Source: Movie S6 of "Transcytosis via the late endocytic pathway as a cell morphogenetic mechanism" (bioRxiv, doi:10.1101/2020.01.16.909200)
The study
The authors film tracheal terminal cells in living Drosophila embryos. Each cell extends a branch containing a subcellular tube lined by apical membrane; the outer membrane is basal. They disturb membrane trafficking and follow membrane and protein markers.

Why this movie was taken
To follow a basal transmembrane protein, the FGF receptor Breathless, when dynamin is blocked. The labelled frames show a shibire-ts embryo, whose temperature-sensitive dynamin is inactivated at 34°C; in recovery experiments the temperature is lowered to 23°C. FGFR::GFP, under its own promoter, is red; the general membrane marker CD4::mIFP, driven in the trachea by btl-gal4, is white. Left: merge; middle: FGFR::GFP; right: CD4::mIFP. The printed clock reads 0.0 min in the first frame and 75.9 min in the last; scale bar 5 µm. The temperature shifts are not marked in the two frames checked. The supplement also lists control cells for this movie; where they appear in the file is uncertain.

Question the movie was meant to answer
Where in the cell is FGFR found, and does its distribution depend on dynamin function?

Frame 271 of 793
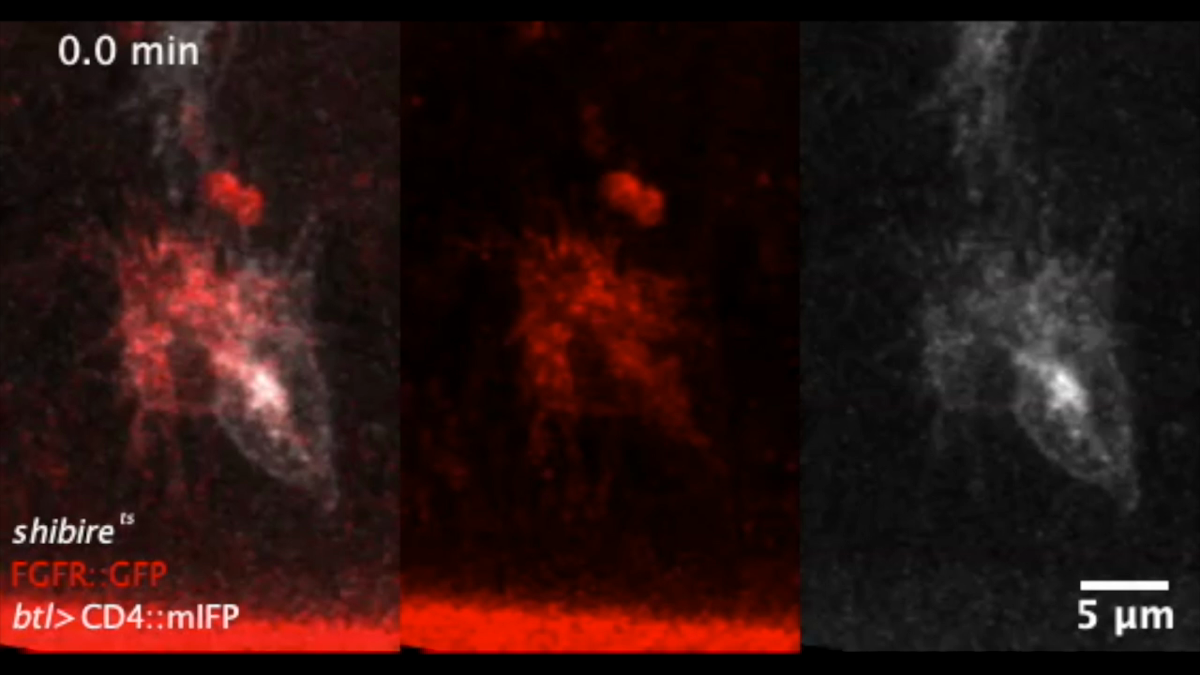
This tracheal terminal cell extends a branch that carries a tube inside it: apical membrane lines the lumen, while basal membrane meets the surrounding tissue. Breathless, the FGF receptor, senses Branchless at the basal surface. Its surface level should reflect secretion, endocytosis, recycling and degradation, and dynamin is needed to pinch endocytic vesicles free.

The control cell shown first gives the normal pattern over 14 minutes. Its tube is a CD4::mIFP line that starts at a bright patch beside a neighbouring cell, curves past an oval, probably the nucleus, and runs down the branch. Breathless is weak along that line; it dots the outer surface and filopodia and is brightest in one to three bodies, about 1 µm across, near the tube's tip.

The shibire sequence is titled dynamin inactivation, so the block starts here or earlier, though the shift itself is not marked. At time zero this cell is younger and spread out, with fine filopodia. FGFR::GFP forms an uneven meshwork over much of it and reaches some protrusions, which fits basal membrane plus some internal pools. CD4::mIFP has its own compact patch, not matched by receptor, probably where the tube enters as in the control. The paired FGFR::GFP bodies beside the cell lack CD4, so they are probably not part of it.

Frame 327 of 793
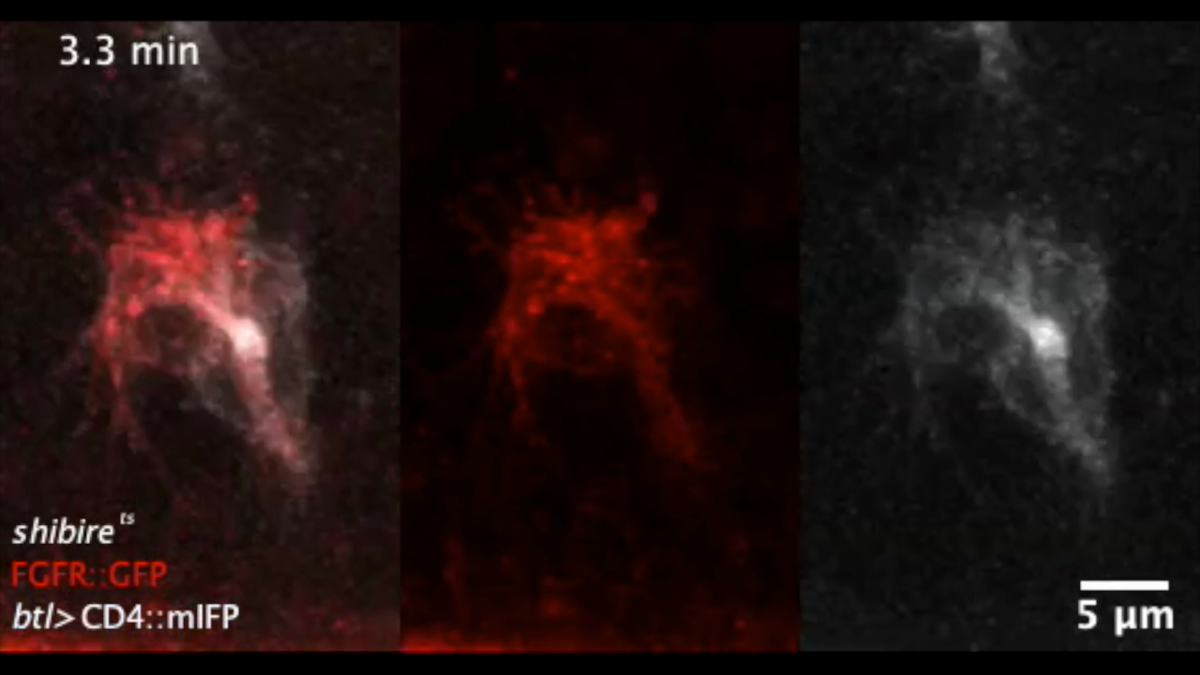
The terminal cell keeps remodelling its basal surface over these three minutes. Its protrusions change shape, and Breathless gathers more densely in the lobe away from the tapering process, in streaks and along several filopodia. Actin-driven membrane movement probably accounts for much of this, since folding or bunching a receptor-bearing surface also concentrates its signal. A few FGFR::GFP puncta stand out at the cell margin and near a filopodium. They could be endosomes, stalled endocytic sites or surface clusters, so they do not show whether internalisation has stopped.

The compact CD4::mIFP patch now sits on a band running into the tapering process. In the control the tube also starts at such a patch, which favours tube membrane here, although receptor signal also follows that process. A rounded space beside it excludes both markers and may be the nucleus or a gap between lobes.

The paired bodies have disappeared while the cell persists, supporting a separate origin. The glow along the edge of the field has also gone, but the background around the cell has changed much less and its overall receptor signal is similar. A dynamin-dependent shift is not yet evident.

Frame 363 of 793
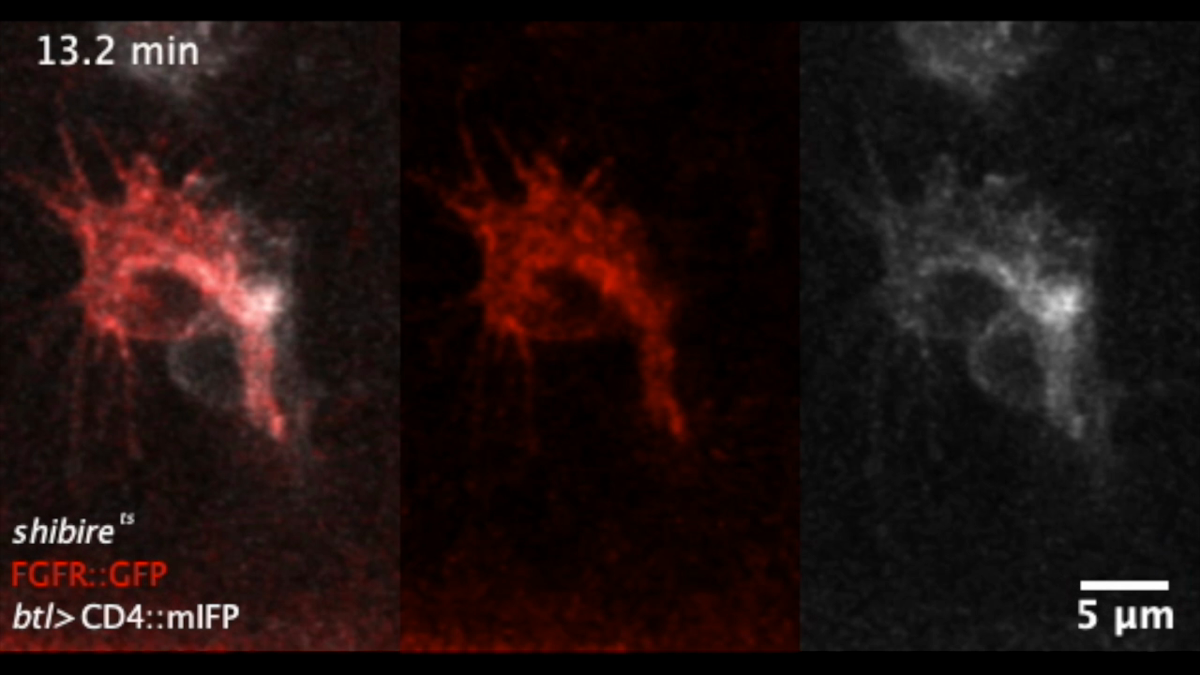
Breathless now covers the terminal cell's protrusive surface more evenly and extends along the tapering process. The cell fans out long, straight filopodia by 6.6 min, and by 13.2 min thin receptor-bearing ones also trail from the opposite side, so this surface is still actively exploring.

The bright internal puncta seen at 6.6 min give way to a finer mesh and a more continuous edge. Blocked endocytosis could do this by leaving receptor on the basal membrane, but focus changes or ordinary turnover could too. Receptor also joins CD4::mIFP in the band that leaves the bright patch and arches over the dark oval, probably the nucleus. The control's tube takes this same course, so the band is probably the young tube; receptor in it could sit in tube membrane, in vesicles around it, or in surface lying over it.

A second rounded space, outlined by CD4::mIFP but nearly free of receptor, becomes clear beside the process. I would revise the first note: much of the CD4-only area probably belongs to a neighbouring tracheal cell rather than to receptor-poor membrane of this cell. A fusion cell would fit, because fusion cells stop expressing Breathless (PMC7056964).

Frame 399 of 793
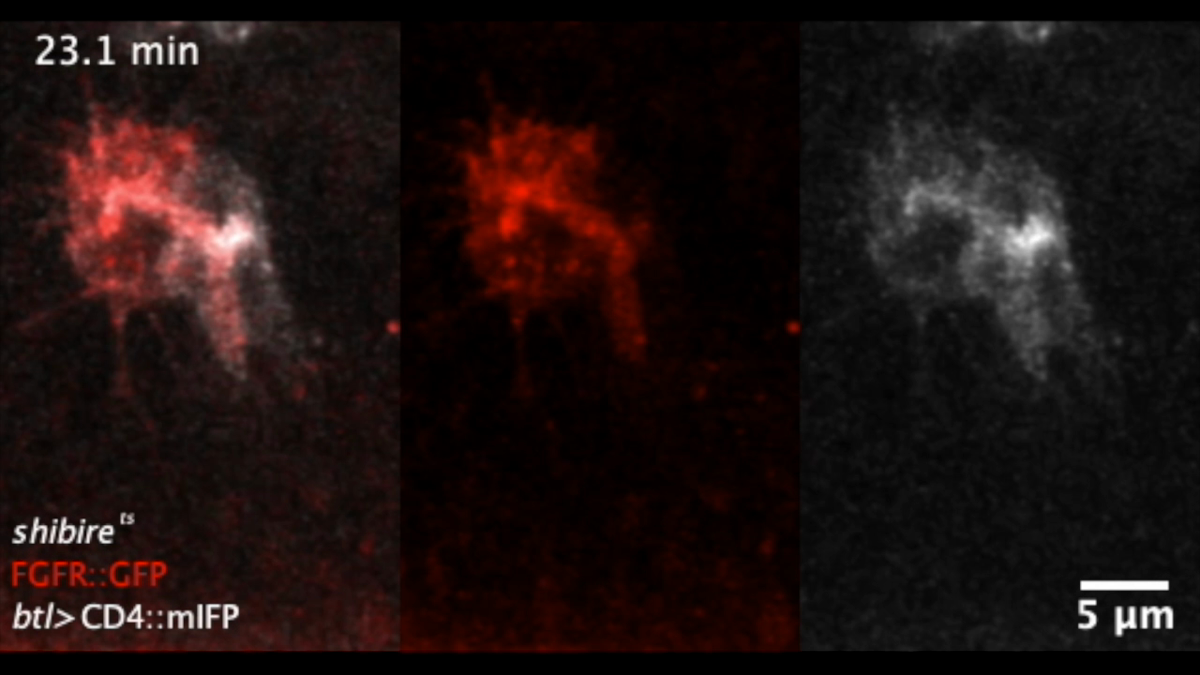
The terminal cell pulls in much of its exploratory edge, while Breathless becomes concentrated beside the probable nucleus. Long filopodia persist at 16.5 min. By 23.1 min those on the leading side are mostly short, and the opposite side keeps a tapered protrusion with a few faint branches. Altered actin or FGF signalling could cause this, but so could ordinary filopodial turnover.

The receptor's inner focus appears by 19.8 min. At 23.1 min it sits at the end of a band running back to the compact CD4::mIFP patch, with scattered receptor puncta nearby. CD4::mIFP also follows this band, so membrane has probably gathered there rather than receptor alone. It could be secretory or endosomal membrane, membrane around the tube, or surface infolds that failed to pinch off.

The continuous edge noted at 13.2 min has not developed into lasting surface enrichment, weakening that hint of blocked uptake. The CD4-rich, receptor-poor region remains beside the cell, supporting a neighbouring tracheal cell.

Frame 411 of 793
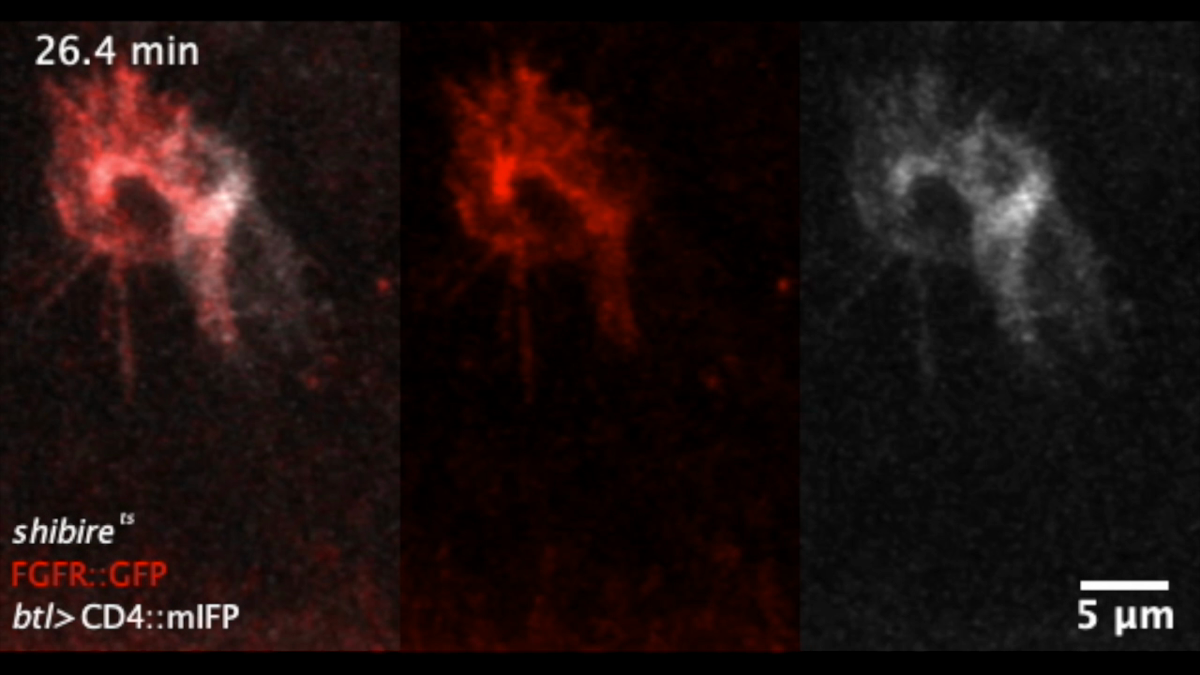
The terminal cell is exploring again. Its leading lobe pushes out ragged, receptor-bearing projections, while the tapered protrusion on the opposite side gives way to a thin, straight filopodium about 7 µm long, with others beside it. This makes the retraction I described at 23.1 min look like ordinary filopodial turnover rather than lasting loss of actin or FGF signalling. Faint CD4::mIFP follows the longest filopodia, so Breathless is extending with basal membrane.

The receptor's inner focus brightens and lengthens beside the probable nucleus: its brightest part grows from under 1 µm² at 23.1 min to about 2 µm². It now ends a band that curves closely around the nucleus. CD4::mIFP marks the same arc, again pointing to gathered membrane, perhaps secretory, endosomal or tube-associated. The puncta over the dark oval have largely gone, leaving it clearer; they may have moved or merged, or a different depth may be in focus. Receptor signal elsewhere in the cell has barely changed, so the inner pool is starting to grow without visibly draining the protrusive surface.

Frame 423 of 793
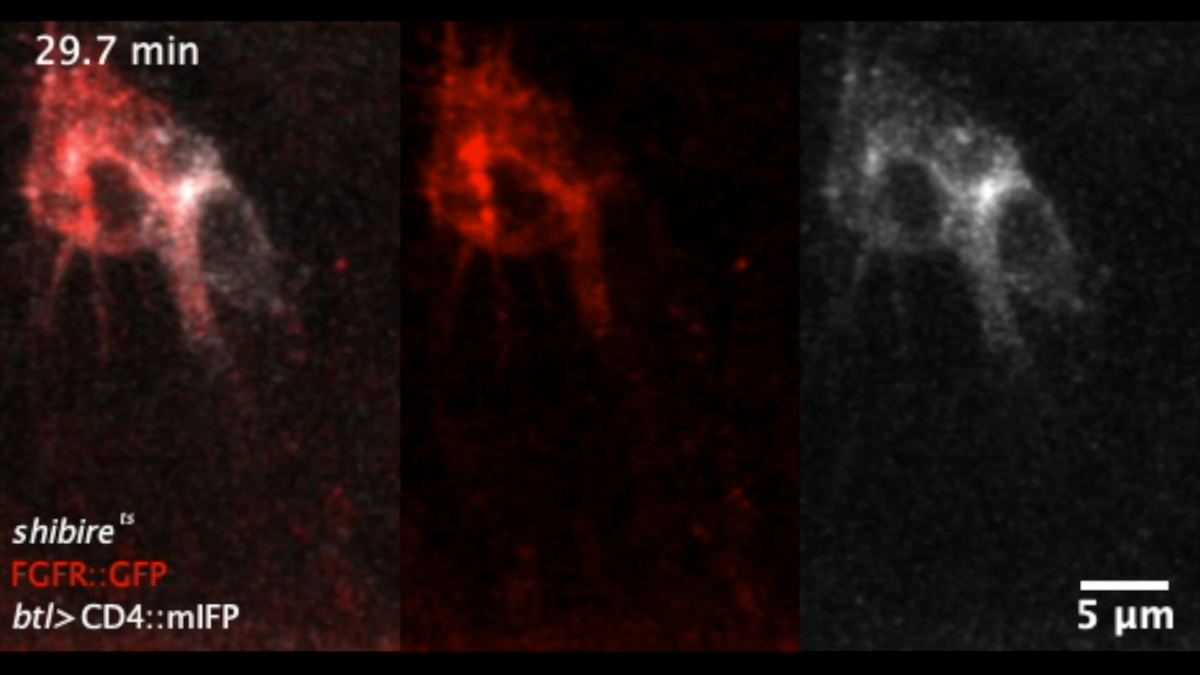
Breathless is now collecting along one side of the probable nucleus. The single inner focus of 26.4 min has become a row of bright receptor clumps reaching down to where the filopodia emerge. CD4::mIFP is strong at the upper end but only modest along the lower clumps, so gathered membrane alone no longer explains this pool; some receptor enrichment is likely. The clumps could be secretory compartments or endosomes, receptor held in tube membrane that dynamin-dependent endocytosis failed to retrieve, or basal infoldings left unsevered. Their approach to the cell edge fits infolding, while their place at the end of the arching band fits the tube; a change in focal depth could also reveal them.

The cell keeps exploring: the leading lobe sends spikes farther out, and the opposite side now carries two main filopodia, roughly 6 µm long, instead of one dominant one. Protrusion therefore continues while the inner pool grows.

CD4::mIFP now outlines the receptor-poor oval beyond the process more completely, supporting a neighbouring tracheal cell with its own nucleus. The compact CD4 patch lies where the two cells meet, so it may be partly contact membrane rather than tube.

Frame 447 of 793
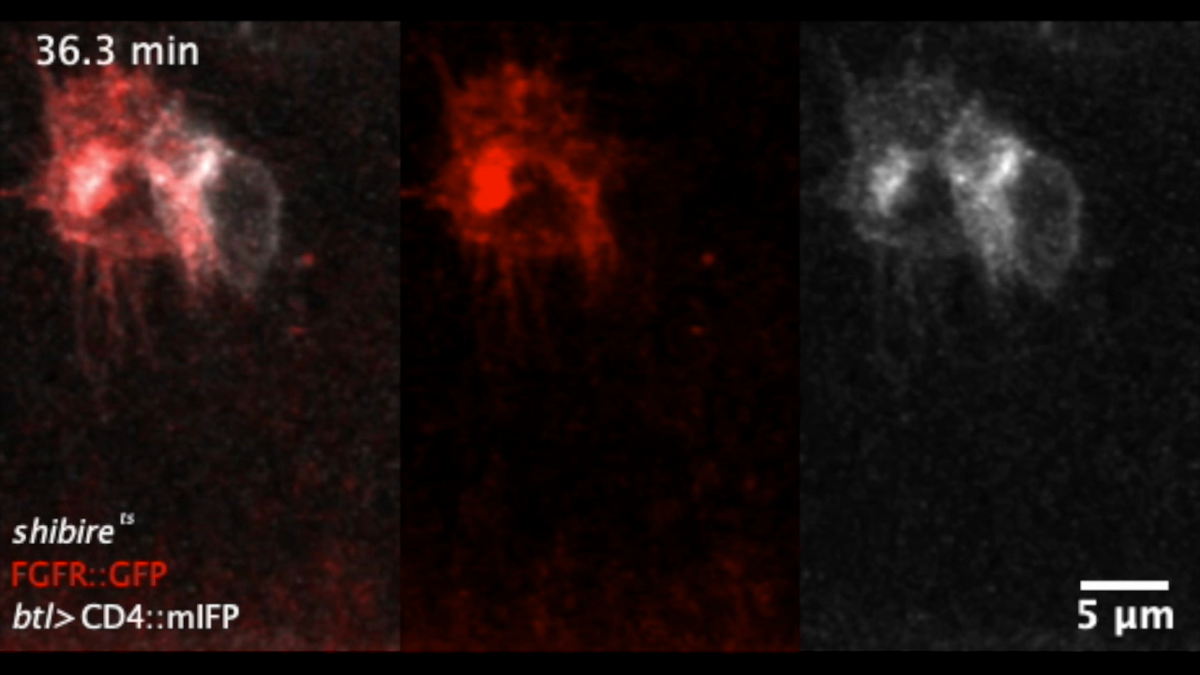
The terminal cell gathers its scattered receptor clumps into one compact mass beside the probable nucleus, roughly 2 by 3 µm. By 33.0 min Breathless has concentrated at the upper end of the row, and by 36.3 min the lower clumps near the filopodial bases have largely gone. CD4::mIFP now brightens in the same mass, so I would correct my last note: much of this pool is densely packed membrane, though receptor enrichment may add to it. The mass lies at the end of the arch that probably marks the tube. Excess tube membrane holding receptor would fit, as would clustered endosomes or secretory membrane, or tangled basal infoldings; in fly nerve terminals, blocked dynamin leaves unsevered invaginations of the plasma membrane (PMC9653092). The mass's continuity with either tube or surface is unresolved.

The basal surface remains dynamic: the opposite-side filopodia are short at 33.0 min, then several thin ones reach about 7 µm at 36.3 min. The tapering process lengthens and then shortens, although the neighbour's tail disappears too, so a tilt or depth change may contribute. Breathless still lines filopodia and cell edge, so the inner pool has not emptied the surface.

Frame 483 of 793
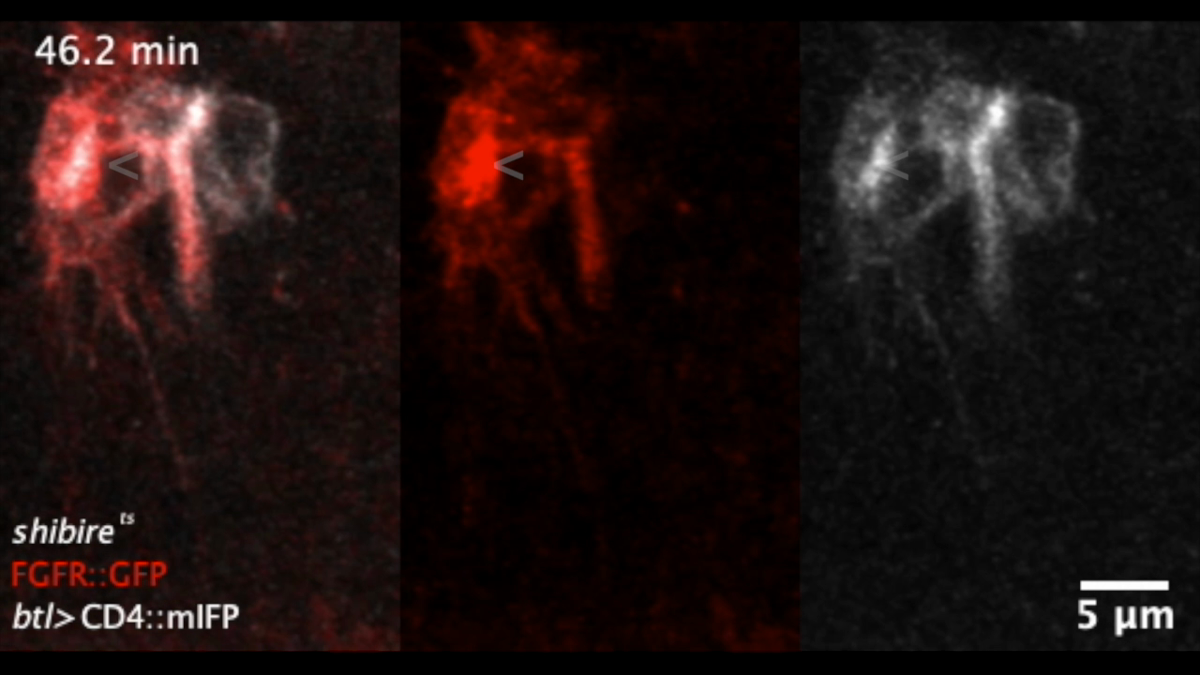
The terminal cell keeps enlarging its inner Breathless pool, but mostly by drawing it out. The compact mass has spread along the nucleus's flank to roughly 3 by 5 µm by 46.2 min, where the authors' arrowhead marks it, while its very brightest part is no larger than at 36.3 min. CD4::mIFP runs through it as a narrower streak, while receptor fills the area around the streak. Dense membrane therefore forms the core, but receptor enrichment probably adds to it, as I first suspected at 29.7 min. The arch still joins the mass to the CD4 patch, so the streak may be swollen or folded tube, with receptor trapped there because dynamin cannot retrieve it. Unsevered basal infoldings and endosomal or secretory accumulation remain possible, because no connection to tube or surface is resolved.

The basal surface still explores: one filopodium extends about 11 µm, longer than any earlier one, so the pool's growth has not stopped protrusion. Both markers run along it.

The tapering process is now a straight, even rod about 9 µm long, joined to the filopodial lobe by a thin strand beneath the nucleus. It could contain another stretch of tube, or be the stalk linking both cells to the branch rather than a protrusion.

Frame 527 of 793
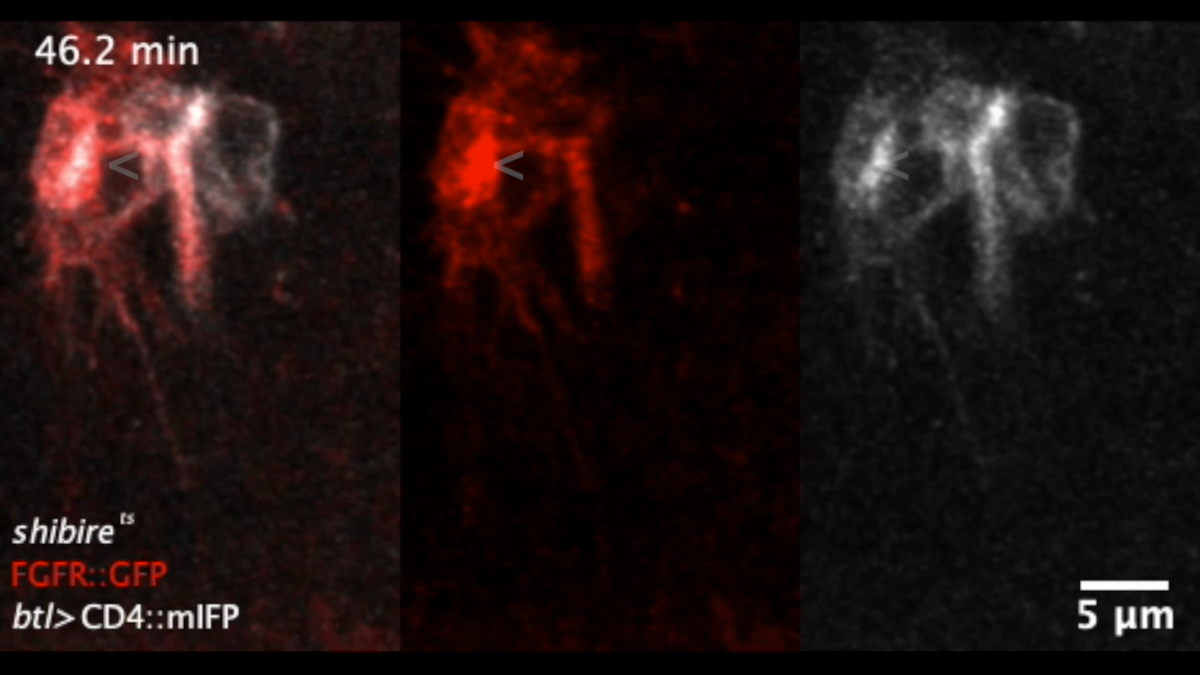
The terminal cell has not changed, because the authors hold the movie at 46.2 min while their arrowhead points to the inner Breathless pool. No biological time passes, so the unchanged pool and filopodia say nothing about how stable they are.

The held image does show where the receptor sits at this point. Breathless is densest in the mass flanking the probable nucleus, but it also lines the rod-like process and the filopodia, so the cell has built up a large inner pool without clearing its basal surface. I would soften my last note's case for receptor enrichment: FGFR::GFP is close to display saturation in the mass, so its greater breadth than the CD4::mIFP streak could be partly a display effect. Whether the pool is tube membrane, infolded surface that dynamin failed to sever, or a separate compartment remains open. Its behaviour once time resumes, especially if dynamin function is restored, would be a better test.

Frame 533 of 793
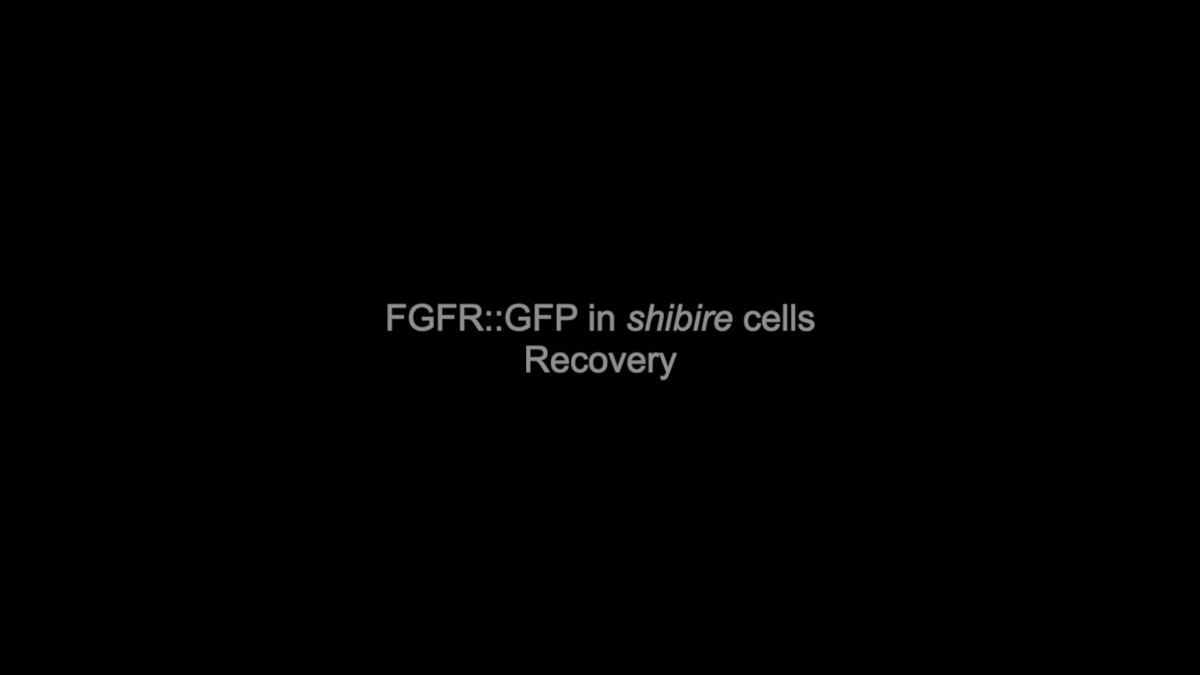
No cell is visible now: the authors' title ends the dynamin-inactivation sequence and announces recovery, meaning the temperature drops to 23°C so that Shibire dynamin can work again. The inner Breathless pool therefore grew during the titled block, although the moment of each temperature shift remains unmarked.

Paralysed shibire flies recover within about 3 minutes of cooling (PMC9653092), so recovery is a useful test. If the pool is tube membrane holding receptor, restored retrieval should thin it along the tube's course, with receptor leaving in vesicles. If it is basal membrane that dynamin failed to sever, scission should break it into puncta carrying both Breathless and CD4::mIFP. A pool that persists would favour a separate compartment or slow clearance. Dispersal alone would not be decisive, because endosomal or secretory traffic could also resume. The title does not say whether the same cell follows, so continuity must be checked first.

